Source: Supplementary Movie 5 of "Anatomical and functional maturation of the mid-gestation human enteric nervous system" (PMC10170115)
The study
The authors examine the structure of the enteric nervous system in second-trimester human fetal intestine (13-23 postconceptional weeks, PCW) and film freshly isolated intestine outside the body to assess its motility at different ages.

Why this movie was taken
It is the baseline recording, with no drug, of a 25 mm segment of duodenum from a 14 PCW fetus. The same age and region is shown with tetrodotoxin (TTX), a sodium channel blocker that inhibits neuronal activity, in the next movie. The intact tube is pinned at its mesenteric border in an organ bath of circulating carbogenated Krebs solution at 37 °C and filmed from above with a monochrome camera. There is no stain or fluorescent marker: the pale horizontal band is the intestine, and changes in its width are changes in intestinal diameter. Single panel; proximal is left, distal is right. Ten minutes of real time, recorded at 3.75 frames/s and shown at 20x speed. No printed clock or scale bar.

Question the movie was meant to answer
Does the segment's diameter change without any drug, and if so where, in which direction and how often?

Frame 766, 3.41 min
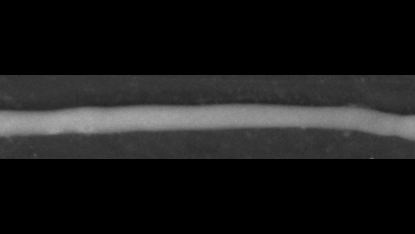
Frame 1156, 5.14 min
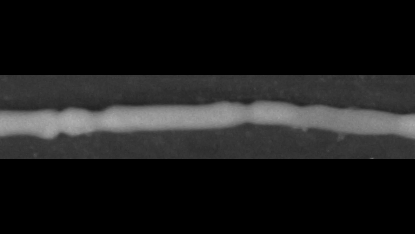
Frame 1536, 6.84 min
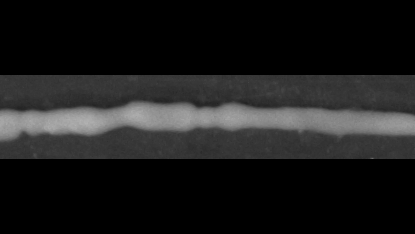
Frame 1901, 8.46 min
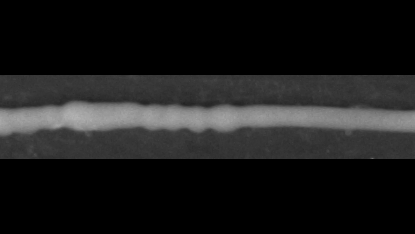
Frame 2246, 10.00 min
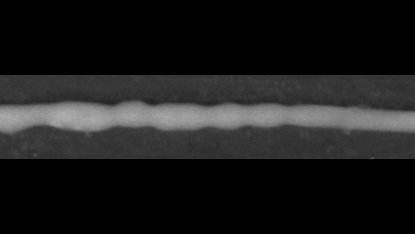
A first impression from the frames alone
Two separated start points keep the same period and seem to shorten it together. Frames and notes: before the clusters touch, both repeat at about 7.5 s and later at about 7.3 s, then near 7 s after joining, although no ring crosses the open stretch. Inference: subthreshold slow waves in muscle or interstitial cells may link them electrically across mechanically quiet tube. If so, the silent stretch is not electrically silent. Equal temperature and similar intrinsic rates could give the same result without any link, and pressure in the shared chamber could couple them mechanically.

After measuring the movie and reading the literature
Two separate gut pacemakers briefly keep step
In a piece of 14-week human fetal duodenum, two ring-forming spots about 9 mm apart squeezed almost simultaneously for about 14 beats while the tube between them carried few or no rings, but this was the only one of eight pairs of spots to match so tightly, and the film cannot show whether one spot was signalling to the other.

The decisive tests of a link cannot be made on this film: nobody cut or clamped the tube between the sites, vented it, or recorded its voltage, and no clear irregular beat occurs to test recovery. What can be measured is timing.

After about three quiet minutes, rings reappear at two places and spread both ways, leaving smooth tube between until the arms meet near 8 min. The proximal place has two successive start points, near x=80-93 and then x=118. From 6.2 to 7.9 min the second one and the distal point both beat every 7.3 s, almost together, with the lag moving 0.08 cycle over about 14 beats. Before 6 min the same comparison wanders by 0.66 cycle with tracked sources, or 0.2-0.3 at most fixed columns. The period drops as the proximal source is replaced, and does not shorten inside the locked window. So the match is real but brief, and 'shorten together' is only partly right.

It was tight in 1 of 8 trackable pairs across three movies. None of six pairs in the same-age jejunum and TTX-treated duodenum equalled it, although one jejunal pair matched within 0.02 s in period with a 0.23-cycle wander.

Is it chance? Simulated independent clocks, filtered as the data were, stay this close in 10% of runs with identical periods and 0.1 s jitter, and 1-4% with modest mismatch. Sliding one record by half a minute or more reproduces the fit in 1 of 25 shifts. These count against chance for this pair. But the window was picked afterwards and eight pairs were examined. Several shorter shifts fit as well, beat intervals do not covary (a weak test), and the lag slips when the ring trains meet, while the proximal source reorganises. I lean narrowly to similar intrinsic rates, 45%, against about 50% for some coupling, electrical or mechanical.

Silent slow waves are untested by diameter. At ring speed, waves from both sites should collide mid-gap before reaching the other start point. The gap itself bulges and ripples by a fraction of a pixel with near-uniform phase at times, as pressure might give, but whole-tube sway confounds this and the gap period does not match the sources during the lock.

The paper plots what looks like the start of this episode (Fig 2c), and I found no comparison of start points. Synchronised separate pacemakers are known in chick organoids and phase locking in small intestine. One human fetal example is what is left.

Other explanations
1) Silent slow waves or other electrical coupling through muscle/ICC (about 25%). FOR: plateau near zero lag; phase-locking of coupled gut oscillators is known. AGAINST: rings travel at 0.33-0.41 mm/s, so silent waves of that speed would take ~10 s or more to mid-gap and should collide there (inference; passive spread or phase-wave coupling escapes this). No travelling gap ripple resolved. Voltage not recorded: untested.
2) Pressure or wall-stretch coupling through the tube between clusters (about 25%). FOR: the gap bulges as clusters approach; small oscillation, 0.2-0.4 px, near-uniform phase over x140-180 at 5.0-5.9 min, local coherence to 0.88. AGAINST: coherence of the averaged gap with the sources is 0.53-0.70, similar to whole-tube sway (0.56-0.64); during 6.2-7.2 min the fitted gap period is 6.5 s, not 7.3. Closed lumen is assumed, pressure was not recorded: untested.
3) External pacing or imaging artefact (about 5%). A whole-tube sway, mostly 6.3-7.1 s, runs through the movie including the quiet phase. AGAINST as pacer: usually shorter than the 7.3 s source period, varies in time and between movies (about 6-11 s). Not cleanly separable: sway period fitted 7.2 s at 6.2-7.2 min, and sway coherence with the distal source is 0.44-0.62. Sampling at 1.07 s cannot exclude aliasing of a faster bath motion.
4) Nerve-mediated link: the paper says patterns persist in TTX at 13-15 PCW. The one TTX pair was looser, so the film does not exclude a neural contribution; unlikely, included in the 25% of rival 1.

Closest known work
Nearest: PMC12373395 (opened, passages): chick gut organoids synchronise when bridged by smooth muscle, and with a gap-junction blocker. Same: separate contractile pacemakers in step. Differs: calcium imaged, engineered bridges, days in culture. 
PMC7494877 (opened, passages): small intestine as coupled ICC oscillators, phase-locking and slips. Differs: contractions continue between sites. 
PMC11903454 (opened, passages): chick caecum latent rhythms; faster site dominates. Differs: suppression, not an equal-phase pair. 
PMC9465477 (opened): purely myogenic stochastic model; origins emerge, drift and vanish. 
PMC8874353 (opened, passages): chick origins map; hindgut-cloaca coordination by arriving waves. 
PMC5319669 (opened, passages): nucleation, annihilation and regional frequencies in chick. 
PMC4740389 (listing only): weakly coupled ICC model. 
Left as new: one human fetal example of near-zero lag across a largely ring-free stretch. No mechanism is added.

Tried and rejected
Duplicate frames: none. Sway as pacer: period usually different and variable, but contamination of gap signals remains. Interval correlation as a coupling test: near zero, but neighbouring-column control had lag sd 0.55 s, so it lacks power. Gap ripple as proof of slow waves: too small and mixed with sway. Unfiltered chance simulation: replaced by one passed through the measuring filter, which is less kind to chance. Fixed columns: replaced by tracked sources; this loosened the early main pair from 0.2-0.27 to 0.66 cycle and left the later pair at 0.08. Recovery after an irregular beat: not testable here.

